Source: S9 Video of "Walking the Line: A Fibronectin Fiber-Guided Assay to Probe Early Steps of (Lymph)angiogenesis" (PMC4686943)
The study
The authors coat microbeads with a confluent layer of human endothelial cells (lymphatic, or umbilical vein, HUVEC), place them on single hand-pulled fibronectin fibers lying on a transparent silicone sheet, and film cells leaving the beads. They test how the fibers and the growth factors VEGF-A and VEGF-C influence this outgrowth.

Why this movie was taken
It is one of the HUVEC examples accompanying the tracking of cells on fibers. Cells and fiber are unlabeled; imaging is phase contrast with a 10x objective, so there are no fluorescent markers. Single panel: part of a cell-coated bead at the left edge, with the fiber running horizontally across the field. Beads and fibers were incubated together for 6 h before imaging. Whether VEGF was added is not stated for this movie. The printed clock (hours:minutes) runs from 00:00 to 19:15 over 78 frames, about 15 min per frame (the methods state 10 min). Scale bar 50 µm.

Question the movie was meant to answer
How do HUVEC that leave the bead move along the fiber over time, in which directions, and how are they positioned relative to one another?

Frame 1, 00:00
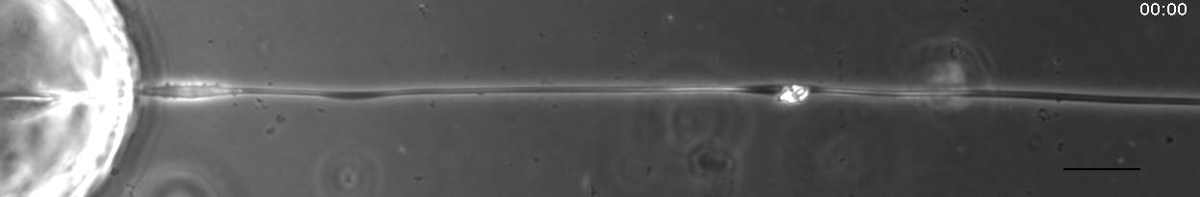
The system is a stripped-down model of early sprouting: human umbilical vein endothelial cells form a monolayer on a bead, and a single fibronectin fiber gives them one adhesive track leading away. In other work, HUVEC bind fibronectin predominantly through integrin α5β1, with a minor contribution of αvβ3 (PMC2636874). Actin-driven protrusion at the front, myosin contraction and release of rear adhesions then move the cell, while VE-cadherin junctions hold it to its neighbours. On a fiber this narrow, protrusion is restricted to two directions, so the movie can test whether cells keep moving outward, reverse, and travel singly or as a connected file.

Outgrowth has already begun during the 6 h before imaging. One cell lies stretched along the fiber right beside the bead, roughly 60 µm long, its flattened body tapering outward and its edge bearing small irregular projections, probably ruffles or short protrusions. Whether it is still joined to the bead monolayer is hidden by the bead's bright halo. A slender, dark swelling about 145 µm from the bead could be a thinly spread cell, but it lacks the bright margin of the first cell and could equally be a thick stretch of fiber. Another dark thickening lies more than 400 µm out, beside a compact refractile body; this could be a rounded cell, a dying one or debris, and only later movement or respreading can tell. A single frame gives no direction of travel.

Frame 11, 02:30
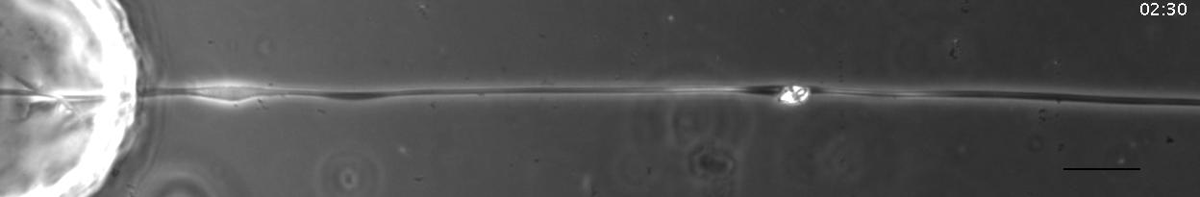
The endothelial cell beside the bead reverses and then travels outward, so fiber guidance fixes the axis of movement but not its sign. Between 00:30 and 00:45 it pulls its outer end back by about 30 µm and becomes a short, thick body against the bead. This is fast enough to suggest released outer adhesions and actomyosin contraction, perhaps helped by a junctional link to the monolayer, though the halo hides any such contact. By 01:15 a cell, most likely the same one, has extended an outward taper again. Its bulge then advances steadily at just over 30 µm/h, with a smoother outline. By 02:30 its rear body has cleared the bead, leaving only a fiber-thin stretch behind, so it is probably moving singly, although a fine tether could be hidden there.

The swelling about 145 µm out has not moved or changed shape, which favours a fiber thickening over a second cell. The distant refractile body and adjoining thickening are also static, showing no sign of migration or respreading.

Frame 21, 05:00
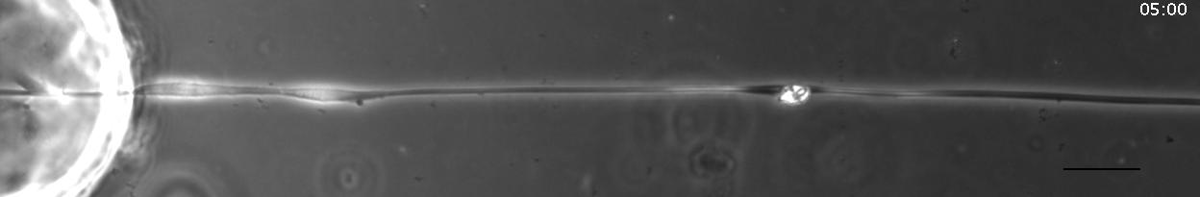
Outgrowth is now serial: a second endothelial cell has left the bead onto the same fiber while the first keeps moving outward. The newcomer widens the fiber at the bead edge from about 03:45. By 05:00 it is a thick spindle roughly 50 µm long, its rear still meeting the bead halo, so it may remain joined to the monolayer.

The leader's bulge advances about 65 µm, slowing to about 15 µm/h between 03:00 and 03:45, then resuming at about 30 µm/h. This uneven pace probably reflects changing balance between front protrusion and rear release. About 90 µm separates the two bodies, with only a fiber-thin stretch between them. They travel in file without visible broad contact, though a fine process could be hidden along the fiber. The leader moved before the follower emerged, so it did not need pushing by it.

The leader's front now overlaps the static swelling, leaving that swelling's identity unresolved. Beside the fiber, changing bulges at the bead margin suggest active protrusion by monolayer cells, although they are out of focus.

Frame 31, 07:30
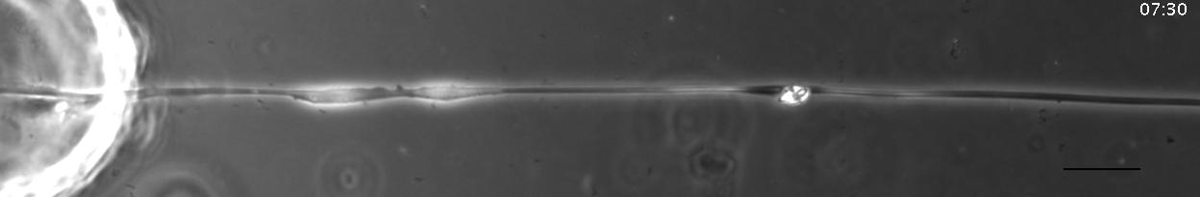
The follower endothelial cell has now left the bead completely and is catching the leader, so the file tightens while both cells keep moving outward. Its rear narrows and pulls clear of the bead by about 06:15, leaving no visible broad link to the monolayer. This fits release of rear adhesions and any junctions, though a fine tether could lie along the fiber.

The follower speeds up from roughly 25 to nearly 50 µm/h after 05:45, while the leader averages about 30 µm/h. Their spacing stays near 90 µm until about 06:45, then falls to about 70 µm by 07:30. The follower's front taper now reaches the leader's narrow rear, where small irregular projections appear. They may be touching end to end, but phase contrast cannot show whether a VE-cadherin junction has formed. The leader does not noticeably speed up as the gap closes, so there is no sign of pushing.

Once the leader's bulge has passed, around 06:30–07:00, the dark swelling reappears between the two cells in its original place. It is therefore a thick stretch of the fiber, not a cell, and it did not stop the leader. The distant refractile body remains static, favouring debris or a dead cell.

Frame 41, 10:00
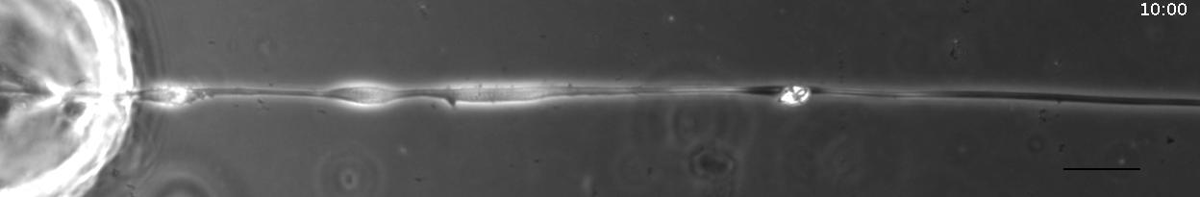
Followers outpace the leader, so the file compacts and the first two endothelial cells now share a single outline. The second cell closes at nearly 60 µm/h against the leader's 30, shortens and thickens around 08:15, and by 08:45 their bulges have merged into one broad, flattened body. No division or detachment is seen, so this is probably two abutting or overlapping cells; phase contrast cannot show the border or any VE-cadherin junction.

After contact, the merged body nearly stalls until about 09:15, then moves outward at roughly 30 µm/h, close to the leader's speed before contact. Its front keeps a long taper out along the free fiber. Contact inhibition of the rear cell's front could explain the pause, as could the work of moving two coupled bodies; catching up again brings no push.

A third cell emerges by 08:00 as a compact body, spreads into a spindle and advances at about 60 µm/h, narrowing its gap to the pair from about 155 µm at 08:45 to 90 µm. By 10:00 a bright, thick body with irregular edges sits just outside the bead, probably a fourth cell not yet spread. Recruitment from the monolayer therefore continues, roughly every two to four hours.

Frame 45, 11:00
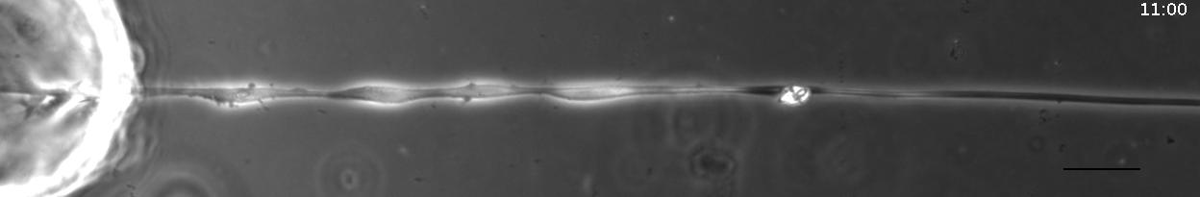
The joined pair comes apart again as the leader moves on without its follower, so their contact was temporary. From 10:15 the merged body resolves into two bulges. The leader's advances at nearly 50 µm/h while the second cell's barely moves, opening about 75 µm between them by 11:00. This supports two abutting cells rather than one spread cell. Contact inhibition could explain it, if contact suppresses the rear cell's protrusion but leaves the leader's free front active. A thin process may still connect them; in other endothelial cultures, leader and follower stay coupled through tensile, asymmetric VE-cadherin junctions (PMC8110786), which phase contrast would not show.

The third cell also stalls after 10:15, about 65 µm behind the second, where their tapers appear to meet. Blocked protrusion is again a likely cause.

The fourth cell flattens from a bright, thick body into a spindle within 15 minutes, clears the bead and advances at nearly 50 µm/h. Its ragged edge suggests active ruffling or blebbing. Four cells now sit in file, with the fastest movement in the cells that have free fiber ahead.

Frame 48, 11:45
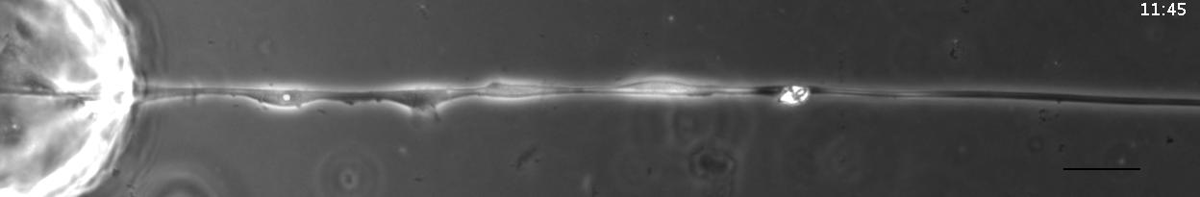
The leader speeds up and pulls away as the three cells behind it advance more slowly, so the file is stretching at its front. Its body moves outward steadily at nearly 60 µm/h, and its gap to the second cell widens from about 75 to 100 µm. Relief from contact at its rear is a plausible cause, though a thin process could still join them. The bulge also shifts from one side of the fiber to the other, so the body probably swings around its track. Its front taper now nears the thickening beside the static refractile body.

The second cell advances at roughly 25 µm/h. The third resumes after 11:15 and closes on it slightly, then turns ragged, with pointed projections off the fiber by 11:45, probably protrusions finding little adhesion there. The fourth slows after 11:30. The dark band between it and the third is mostly the fiber's own thick stretch, uncovered as the third moves on; only its scalloped edge at 11:45 is new, probably processes of one or both cells lying along it. A bright spot in the fourth may be a vacuole or debris. The fiber beside the bead widens too: a trailing tail or a fifth cell's first protrusion.

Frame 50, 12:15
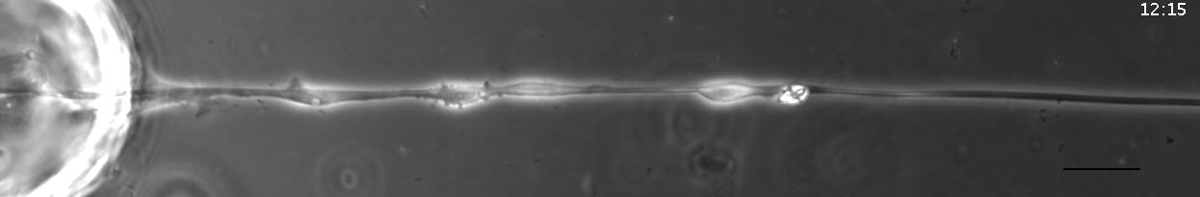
The leader pulls in its rear and accelerates, so the front of the file keeps stretching. By 12:00 its trailing half has shortened into a compact lens with a small dark knob behind, probably a retraction remnant. The body then slides outward, swinging across the fiber again, averaging nearly 100 µm/h and fastest after 12:00. This fits rear adhesions releasing and myosin contraction adding to pull from the front. It leaves the second cell about 130 µm behind, and its front now meets the thickening beside the static refractile body.

The second cell keeps to roughly 30 µm/h, while the third and fourth speed up to about 50–55 µm/h. The third stays ragged but closes to about 45 µm behind the second, their tapers meeting. Between third and fourth the scalloped edge is gone by 12:00, leaving the smooth, thick stretch of fiber, so any overlap of their processes was brief. The fourth's bright spot travels with it, favouring a vacuole or attached particle. By 12:15 a small dark knob projects sideways from its rear half.

Tissue fans out from the bead margin onto the fiber, making an emerging fifth cell more likely.

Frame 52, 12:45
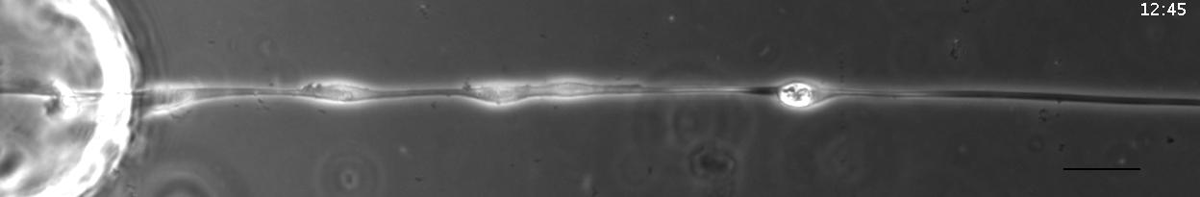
The leader runs onto the refractile body, then stops and rounds up. It covers roughly 30 µm by 12:30, matching its fastest step so far, probably as rear tension releases. It then contracts into a bright, compact oval about 25–30 µm long around or over that body, with thin tapers still on the fiber. Its rear leaves the dark thickening next to the body bare and unchanged, so that thickening belongs to the fiber or attached debris. The rounding could be preparation for division, contraction against an obstacle or attempted engulfment; the body's own brightness hides any chromosomes. The second cell now lies about 160 µm behind.

The fourth cell tests the surface beside the fiber: a ragged, fan-like protrusion extends about 20 µm sideways by 12:30 and is gone by 12:45. Its body barely moves meanwhile, then advances about 15 µm, suggesting poor grip off the fibronectin and protrusion redirected along it. The third cell advances at about 50 µm/h and becomes smoother, closing to about 40 µm behind the second, which moves on without a pause at about 40 µm/h. The bulge at the bead thickens along the fiber, supporting a fifth cell.

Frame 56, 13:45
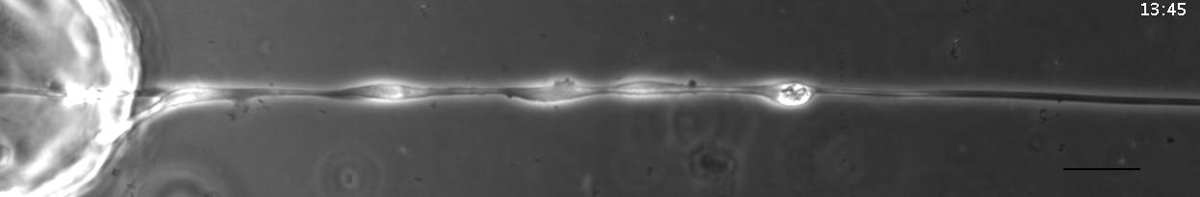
The leader stays held at the refractile body while its followers keep migrating, so the file compacts again from behind. By 13:00 the leader bulges slightly outward, exposing the bright body at its rear; between 13:30 and 13:45 it slips back by roughly 20 µm and sits around that body, with a taper toward the bead. It produces no daughters, which weakens my division idea and favours a snag or attempted engulfment, though the brightness hides the nucleus. Moving a little past the body and then back suggests a cell still adhering to it while protruding both ways.

The second cell advances most, at about 50 µm/h, cutting its gap to the leader from about 160 to 95 µm. It also draws away from the third, which moves at about 35 µm/h with transient knobs, perhaps blebs. Free fiber ahead again goes with faster movement. The fourth cell sheds its ragged edge after 13:00 and becomes a smooth spindle, moving about 30 µm/h, fastest while ragged. Ruffling therefore does not simply mean stalling.

A fifth cell now stretches obliquely from the bead margin onto the fiber, its rear apparently still attached, so recruitment continues.

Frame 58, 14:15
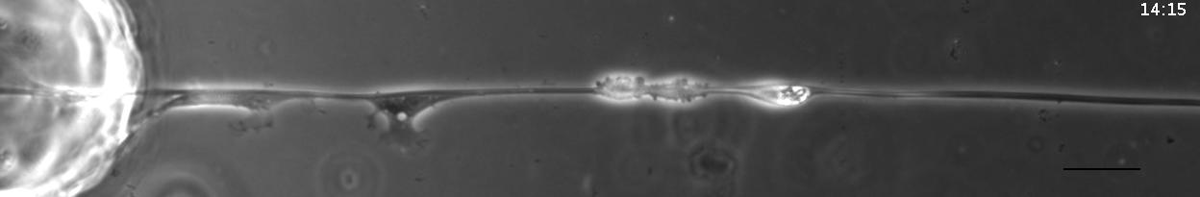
The file splits into two behaviours: the second and third cells crowd up behind the stalled leader, while the fourth flattens sideways off the fiber. After 14:00 the third cell's rear snaps forward more than 40 µm in 15 minutes, shortening it into a compact, thick body and leaving bare-looking fiber behind. This fits rear adhesion release with myosin contraction. It closes to about 35 µm behind the second cell, their bodies nearly abutting. The second advances about 40 µm/h, to roughly 65 µm behind the leader; both now have knobbly edges, probably blebs or ruffles.

The fourth cell becomes a thin triangular sheet reaching over 30 µm from the fiber, then drifts back roughly 10 µm toward the bead. Its concave edges suggest tension between fiber and off-fiber attachments. This protrusion persists and grows, so my "poor grip" reading was too simple.

The fifth cell flattens along the fiber with a ragged front, a thinning strand still reaching the bead. The leader slips back a little further, with the refractile body now at its outer end.

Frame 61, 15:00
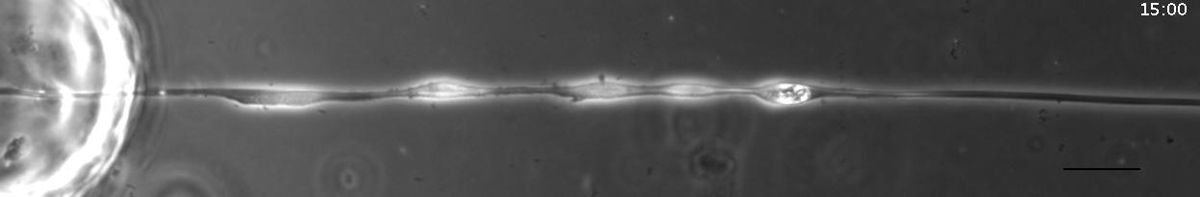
The crowded file relaxes as the third cell reverses. It first stays against the second and lengthens rearward, then its body shifts roughly 20 µm toward the bead after 14:45, opening their gap from about 35 to 55–60 µm. Contact inhibition is a likely cause: with its outer end blocked, the third cell probably repolarises toward the free fiber behind. In neural crest cells colliding on narrow tracks, about three quarters of pairs reverse (PMC5161303); here the earlier catch-ups led to stalls instead, so reversal is not the usual outcome on this fiber. The second advances less than 10 µm and stops about 60 µm behind the leader, which remains held at the refractile body.

The fourth cell withdraws its sheet within 15 minutes, becoming a thick spindle that advances at about 45 µm/h. The off-fiber spreading was therefore temporary, and contraction probably overcame its weak adhesions. With the third backing toward it, their gap shrinks from about 145 to 105 µm.

The fifth cell loses its visible strand to the bead by 14:30, puts out and retracts a sideways protrusion, then moves outward as a smooth spindle at about 45 µm/h. Fiber guidance prevails after each sideways excursion.

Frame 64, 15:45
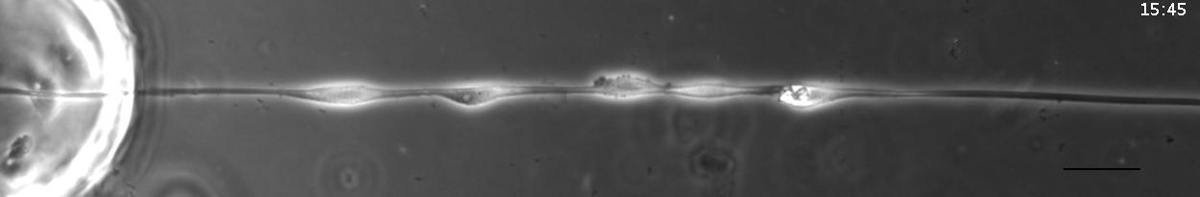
The third endothelial cell gives up its reversal and turns outward again, so its backward move was brief. It holds near its position until 15:15, with knobs and ragged projections clustered at its bead-facing end. It then moves about 20 µm outward, mostly after 15:30, as that end shortens and leaves thinner fiber behind. The turn follows the fourth cell's approach to within about 90 µm, so end contact may have repolarised it, but touching processes cannot be confirmed.

The fourth advances about 11 µm by 15:15, slows to half that over the next 15 minutes, then regains its pace while staying about 90–95 µm behind the third. The fifth moves at about 55 µm/h, gathering from a flat sheet into a symmetric spindle, and closes to about 90 µm behind the fourth.

The leader's bulk shifts nearly 30 µm outward, mostly by 15:30, past the refractile body, which stays in place at its rear. This favours a snag being bypassed over engulfment, although the leader has reached this position before and slipped back. The second follows by about 13 µm, mainly after 15:30.

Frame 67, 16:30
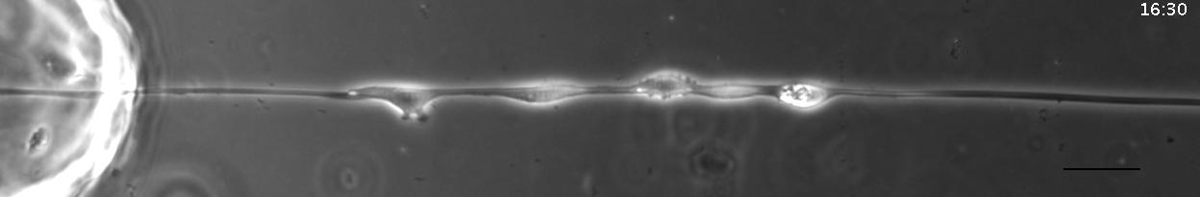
The file compacts against the held leader again as the four cells behind it all migrate outward. The fourth cell moves nearly 20 µm by 16:00, then slows to roughly 10 µm per 15 minutes as it closes to about 75–80 µm behind the third. The third advances at about 35 µm/h while still ragged and knobbly, so this edge activity, probably blebs or ruffles, does not stop migration. The second slows to a halt about 50 µm behind the leader, consistent with a blocked front.

The leader rounds up around the refractile body again by 16:15, pulling in its outer taper, so my reading that it was bypassing a snag was premature; attempted engulfment remains possible.

The fifth cell sends a narrow process sideways near its front at 16:15. By 16:30 its body has moved up to that point and spread into a triangular flap nearly 20 µm off the fiber, while its rear shortens. The concave edge and small tip knobs suggest a tensed, locally anchored protrusion, probably weakly attached to the silicone.

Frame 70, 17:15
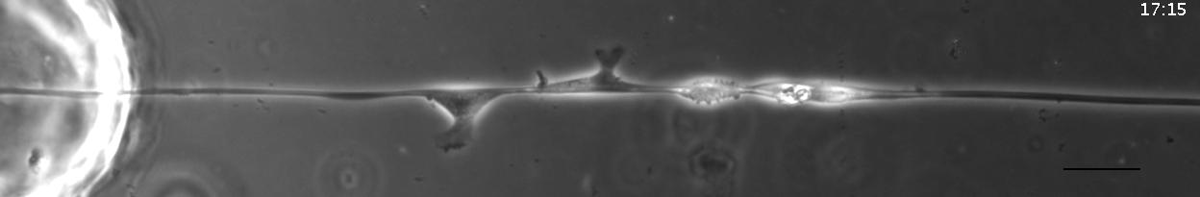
The two rear endothelial cells keep migrating while spread partly off the fiber, so sideways spreading and guided advance can occur together. The fifth cell extends two prongs by 16:45. Its body then moves outward at about 60–75 µm/h as the rear prong withdraws and the front side becomes a triangular protrusion about 30 µm long. Concave, tensed edges fit contraction between local off-fiber anchors and the fibronectin, with the rear anchor probably released first.

The fourth cell changes faster: from a small knob it spreads by 17:00 into a thin sheet over 30 µm wide, probably by actin-driven protrusion. By 17:15 it has contracted, leaving a forked process near its front and a small retraction remnant behind. Its body still gains about 25 µm.

The third advances about 35 µm/h, still knobbly. The second closes until it abuts or overlaps the leader at the refractile body, while the leader's bulk moves over 20 µm beyond. This again favours bypassing a snag, though it has slipped back before.

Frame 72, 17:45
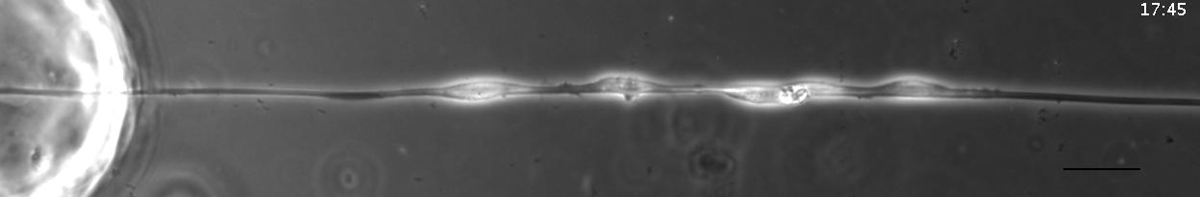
The leader breaks free of the refractile body and migrates onto open fiber. Its bulge advances about 50 µm in 30 minutes, close to 100 µm/h, while the refractile body stays behind in place. This argues strongly against engulfment and for a snag, assuming the cells have kept their order. The second cell is compact around that body at 17:30, and by 17:45 a bulge, probably its own, lies just past it, about 60 µm behind the leader. The second is therefore passing the same obstacle far faster than the leader did.

The third cell loses its knobs by 17:30, becomes a smooth spindle and speeds up to roughly 70 µm/h, closing in behind the second. Release of the blocked front probably lets the whole leading group move.

The rear cells withdraw from the silicone. The fifth contracts its prong into a compact lens by 17:30, then re-elongates with little advance. The fourth keeps its process until 17:30 and loses it by 17:45; meanwhile its rear pulls in and its bulk gains at least 20 µm, so it migrates while still anchored sideways. Contraction again seems to overcome weak off-fiber adhesions.

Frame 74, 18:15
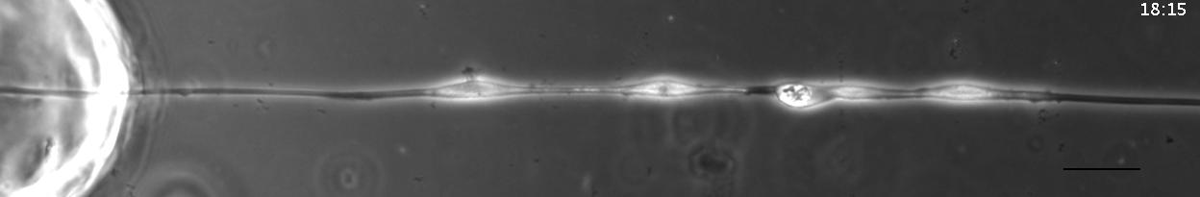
The third endothelial cell now meets the obstacle and balls up there as the leader had, while the first two move on. Its bulk advances slowly until 18:00; then its rear snaps forward about 30 µm, leaving a compact, bright oval around the refractile body. Each cell in turn has shortened at this spot, which favours local mechanical hindrance plus rear contraction over division preparation, though the nucleus is hidden. Rear withdrawal bares the dark thickening beside the body again, unchanged after three cells have crossed it, so it is part of the fiber or attached debris, not a migrating cell.

The leader slows to roughly 65 µm/h but still outpaces the second, which averages about 45 µm/h clear of the obstacle; their gap widens to about 75 µm.

The fourth cell trails a dark knob at 18:00, loses it and becomes a smooth spindle moving at about 50 µm/h. The fifth gains a few micrometres, then slips back as a ragged knob appears on its side, perhaps a bleb or renewed off-fiber protrusion.

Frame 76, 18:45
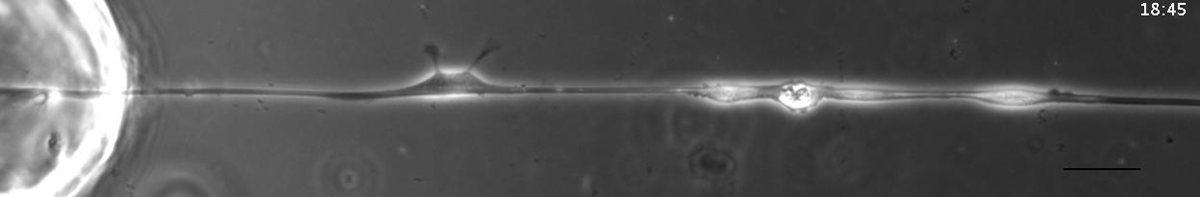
The fourth endothelial cell now catches the third, held at the obstacle, so the file compacts in its middle while stretching at both ends. The fourth advances about 14 µm by 18:30, then nearly 30 µm in the next 15 minutes. Knobs line its narrowing rear, suggesting release of rear adhesions with contraction and perhaps blebbing. It stops about 45 µm behind the third, their tapers apparently meeting. The third stays balled around the refractile body with no net advance or daughters, again favouring a snag over division.

The leader, with open fiber ahead, gains about 35 µm, slowing after 18:30. The second is lower and elongated, moving little, so their gap widens to about 95 µm. The second also has clear fiber ahead, so free space alone does not set speed.

The fifth reverses by about 15 µm. It first domes off the fiber, then holds two thin prongs ending in small fans nearly 30 µm out. Its concave edge between them suggests contraction against local anchors on the silicone, probably competing with fiber-guided advance.

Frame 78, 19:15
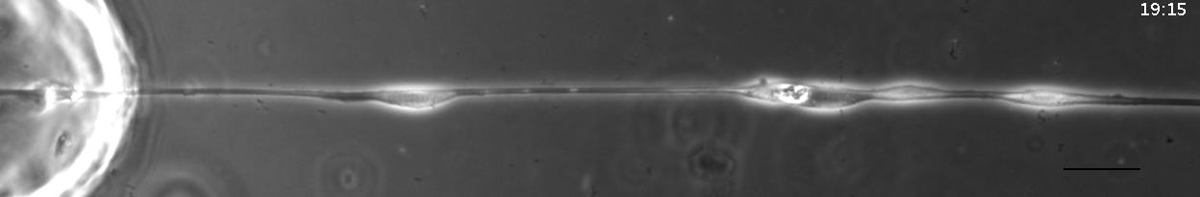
The file ends by splitting: four endothelial cells move outward while the fifth migrates back toward the bead. The fifth loses its outer prong by 19:00 and its bead-facing one by 19:15, becoming a smooth spindle on the opposite side of the fiber. It backs up about 23 µm in 30 minutes, so this is now sustained reversal. The order of release suggests that the outer side has become its rear, with contraction freeing weak anchors on the silicone. Its gap to the fourth widens from about 190 to 235 µm, so no visible cell body blocks it; loss of contact cues or a polarity switch may explain the turn.

The third's bulk slides past the refractile body, which stays in place, again favouring a snag. The fourth arrives behind it, then slows. The second resumes at about 55 µm/h, gaining on the leader at about 40.

Overall, the fiber fixes the axis and movement is mostly outward, while cells advance, stall or occasionally reverse individually, with transient contacts and changing spacing.

